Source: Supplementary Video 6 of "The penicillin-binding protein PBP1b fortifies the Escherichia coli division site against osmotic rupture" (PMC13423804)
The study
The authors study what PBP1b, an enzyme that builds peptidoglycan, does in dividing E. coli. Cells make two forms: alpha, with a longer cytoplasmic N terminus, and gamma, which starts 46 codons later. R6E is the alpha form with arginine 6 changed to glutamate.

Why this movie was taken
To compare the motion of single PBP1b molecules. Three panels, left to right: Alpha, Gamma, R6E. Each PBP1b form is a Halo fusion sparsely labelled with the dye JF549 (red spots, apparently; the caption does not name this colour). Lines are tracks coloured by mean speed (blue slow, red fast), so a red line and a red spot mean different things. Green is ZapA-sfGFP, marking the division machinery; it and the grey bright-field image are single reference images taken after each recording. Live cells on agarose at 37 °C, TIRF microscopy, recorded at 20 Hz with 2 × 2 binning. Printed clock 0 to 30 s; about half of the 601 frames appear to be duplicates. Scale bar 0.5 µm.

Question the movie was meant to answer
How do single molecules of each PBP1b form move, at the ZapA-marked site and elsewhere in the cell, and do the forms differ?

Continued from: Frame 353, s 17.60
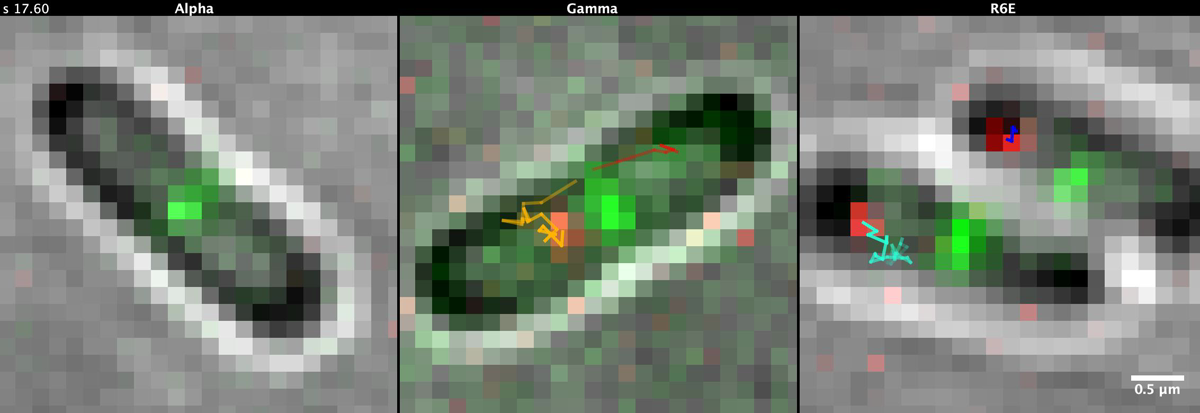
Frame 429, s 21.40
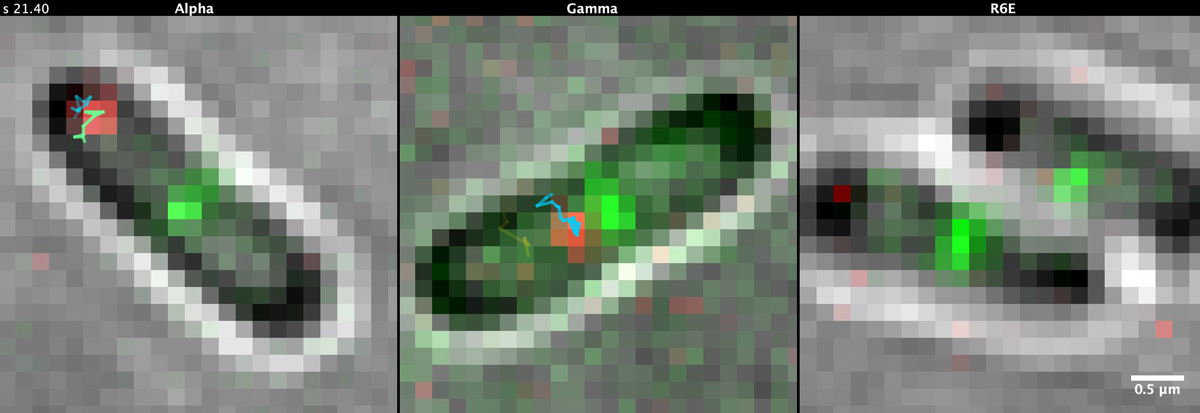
Gamma PBP1b now slows next to the division site without clearly joining it. Between pole and midcell, successive gamma tracks loop within about 0.4 µm from 18.80 to 20.20 s. A new one begins nearer the flank at 20.80 s, moves roughly 0.4 µm, touches ZapA's edge around 21.20 s and knots within about 0.15 µm beside it by 21.40 s. If these are one molecule, it passed from hindered wandering to tighter confinement. The knot lies just off the band, so wall binding or crowding explains it as well as septal partners do.

Alpha reappears at ZapA first. A dim, untracked signal flickers on one edge of the band from 19.30 to 19.70 s, shifting little, and is gone by 19.80 s: a short stay that the tracking missed. Alpha is then seen at a pole, confined within about 0.2 µm at 20.80 s, with a somewhat faster track beside it by 21.40 s. Slow alpha motion thus recurs away from ZapA, so slowness alone is not a septal signature.

R6E's neighbour molecule, which I called nearly still at the pole, ranges over about 0.4 µm by 18.80 s, so that pause was brief. Both R6E tracks are then lost, leaving only an untracked polar signal at 21.40 s.

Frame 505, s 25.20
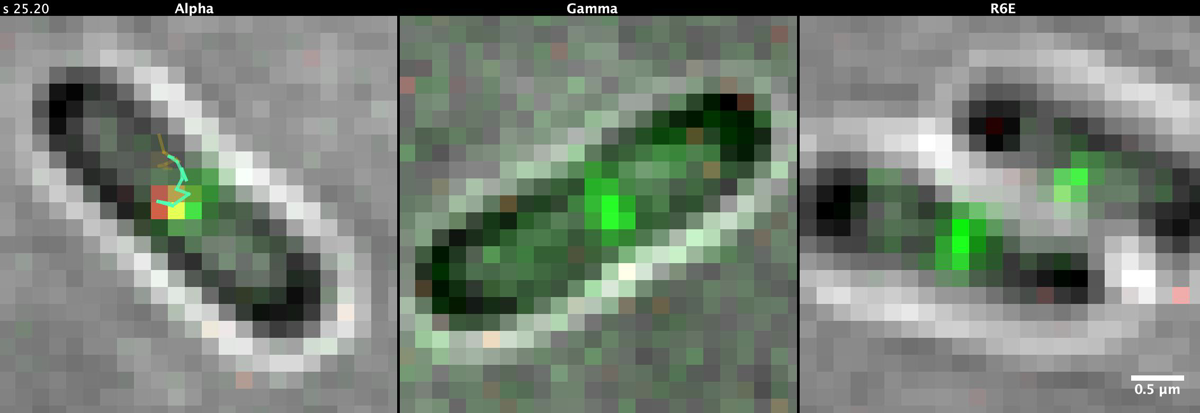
Alpha PBP1b now reaches the division site again and slows as it arrives. After the polar tracks end, a fairly fast molecule appears between pole and midcell by 22.60 s. It wanders to one flank, crosses about 0.5 µm to the other by 24.00 s and makes short steps near ZapA's edge. Its signal fades around 24.50 to 24.60 s but returns at the same place by 24.70 s, so it probably blinked. A slower track then starts there and works about 0.4 µm onto ZapA, overlapping it at 25.20 s. If this is one molecule, it diffused to the site and met partners or crowding there; the gap also allows a second molecule, and the overlap is too short to show capture.

Gamma's confined signal last touches ZapA's edge at 21.60 s and is then lost, so the end of that confinement could be bleaching or release. Weak gamma signal returns on the band at 24.10 s and beside it at 24.30 s, untracked, so gamma still visits.

R6E loops over about 0.5 µm and heads toward ZapA by 23.30 s, but is lost before reaching it. In its neighbour, a near-polar signal with a very slow track at 22.00 s reappears at the same place at 24.60 s, perhaps one held molecule that blinks.

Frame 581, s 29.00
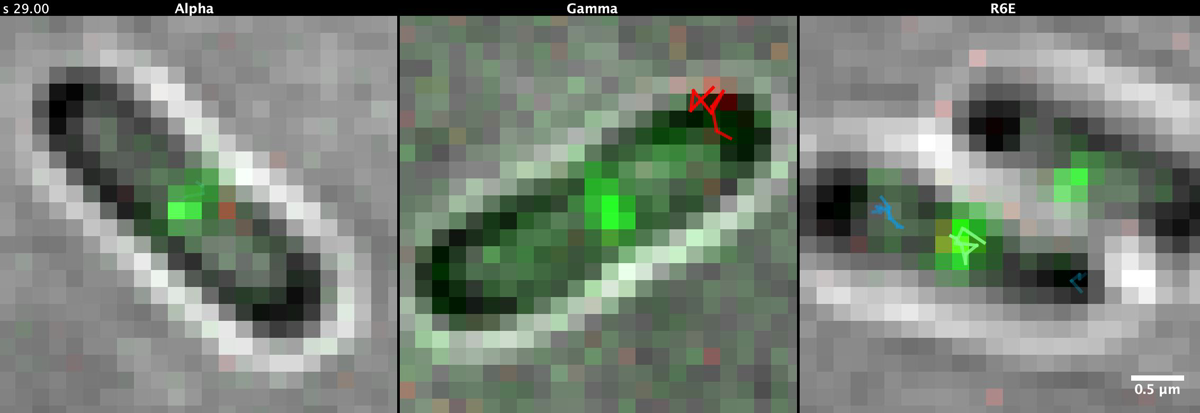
Alpha PBP1b remains around the division site after arriving, which strengthens the idea that something there slows it. The molecule that reached ZapA by 25.20 s loops within about 0.4 µm and still overlaps the band at 27.10 s. By 27.80 s its path leads toward one flank and its signal is faint, then lost. More than 2 s of restless lingering suggests repeated weak binding, probably to septal partners, more than rigid anchoring; bleaching could have ended the track. An untracked alpha signal beside ZapA at 29.00 s may be another molecule.

R6E again shows that it can visit. Untracked signal lies at ZapA's edge at 27.10 to 27.20 s and again at 27.60 s, and from 28.50 to 29.00 s a molecule zigzags within about 0.4 µm over ZapA. It moves faster than its slow counterpart between midcell and pole, which tightens from about 0.3 to 0.2 µm by 27.80 s, so R6E's tightest hold here lies off the septum. Another runs about 0.5 µm poleward by 26.40 s.

Gamma reappears only near a pole, moving fast, so its absence from ZapA is weak evidence.

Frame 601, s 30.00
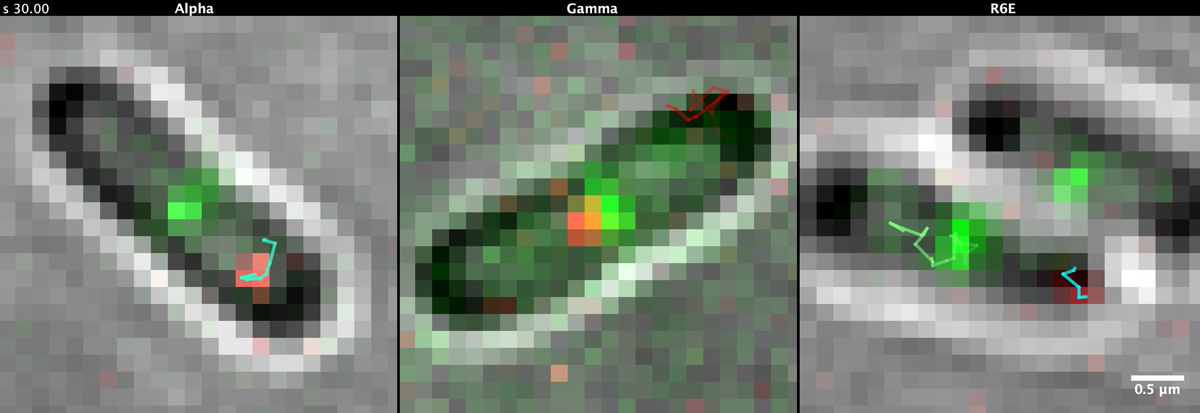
R6E PBP1b leaves the division site again, so its latest contact also fails to become a lasting hold. The molecule zigzagging over ZapA at 29.00 s is at the band's edge by 29.20 s and about 0.7 µm toward the pole by 29.60 s, then is lost. Free diffusion or release from weak binding would both fit. Another R6E molecule makes short steps near the opposite pole.

Gamma's fast polar molecule is lost after about 29.40 s. A strong, untracked gamma signal then overlaps ZapA's edge at 30.00 s, confirming that gamma's recent absence meant little; it may be a different molecule.

Alpha's dim signal beside ZapA appears to step away along the flank from 29.00 to 29.60 s, with gaps. A molecule picked up there moves about 0.4 µm toward the pole, then slows away from the septum, so this looks like another visit that ended by diffusion.

Across the movie, all three forms reach ZapA and switch between faster and slower motion. Alpha's longest apparent stay, about 5 s, hints at stronger retention, but at least two alpha molecules shared that site, and a gamma signal sat at ZapA for over 2 s. So few cells and interrupted tracks cannot establish a difference.

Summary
PBP1b builds peptidoglycan from the inner membrane, and must diffuse to sites of synthesis and stay there long enough to work. All three forms mixed fast roaming with near-stillness, consistent with diffusion interrupted by temporary holds. From the first frame to 2.20 s a gamma signal stayed at the end of the ZapA band while another gamma molecule visited and left. Alpha was followed beside or across ZapA from 2.20 to 7.10 s, its steps tightening to within 0.2 µm after about 5.6 s, but a second alpha molecule joined it by 2.80 s and one left by 5.00 s. R6E made brief visits, then loitered around ZapA for about 2 s until 12.60 s. Gamma apparently passed the division plane at 11.20 to 11.50 s and again by 16.80 s. Alpha lingered at ZapA again from about 25 to 27.8 s; R6E zigzagged over it at 29.00 s and left. Holds also occurred far from ZapA, notably gamma near a pole until about 8 s. Bleaching, blinking and gaps hide most true binding times.

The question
Partly. The movie shows how single molecules move: each form reaches the ZapA-marked site, passes or lingers, and elsewhere switches between fast and confined motion. Earlier tracking of PBP1b likewise found a bound minority, spread along the cell axis, among diffusing molecules (PMC7002073). Whether the forms differ is not settled. Alpha's long stay (2.20 to 7.10 s) contrasts with R6E's departures (6.10, 6.60, 29.60 s), which hints that the N-terminal tail and its arginine 6 aid retention. Against this, the alpha stay involved at least two molecules, gamma signal sat at ZapA for about 2.2 s without the tail, and R6E loitered there (10.00 to 11.90 s). With one or two cells per form, few labelled molecules and ZapA imaged only afterwards, a real difference would need dwell times from many cells.

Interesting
1. Gamma stayed within about 0.2 µm near a pole from 3.20 s until about 8 s, and signal was mostly present there from the start. PBP1b may be bound to wall or partners, perhaps for repair. I am fairly sure of the confinement, unsure of the cause. Compare catalytically inactive PBP1b and cells lacking LpoB, whose loss lowers the bound fraction (PMC7002073).

2. Alpha wandered across ZapA before tightening (5.20 to 6.80 s). Weak recruitment could precede firmer engagement; ZipA and FtsN, which bind PBP1b (PMC6269477), are candidate partners. Confidence is low, since two alpha molecules mingled there. Sparser labelling, state-switching analysis and acute inhibition of septal synthesis would test this.

3. Gamma apparently crossed the division plane (11.20 to 11.50 s, and by 16.80 s), so the ring at this stage may not block diffusion of an inner-membrane protein. Confidence is moderate: the first crossing is untracked and the second spans separate tracks, with other gamma molecules nearby. Photoactivating PBP1b in one half-cell, at successive constriction stages, would measure exchange.

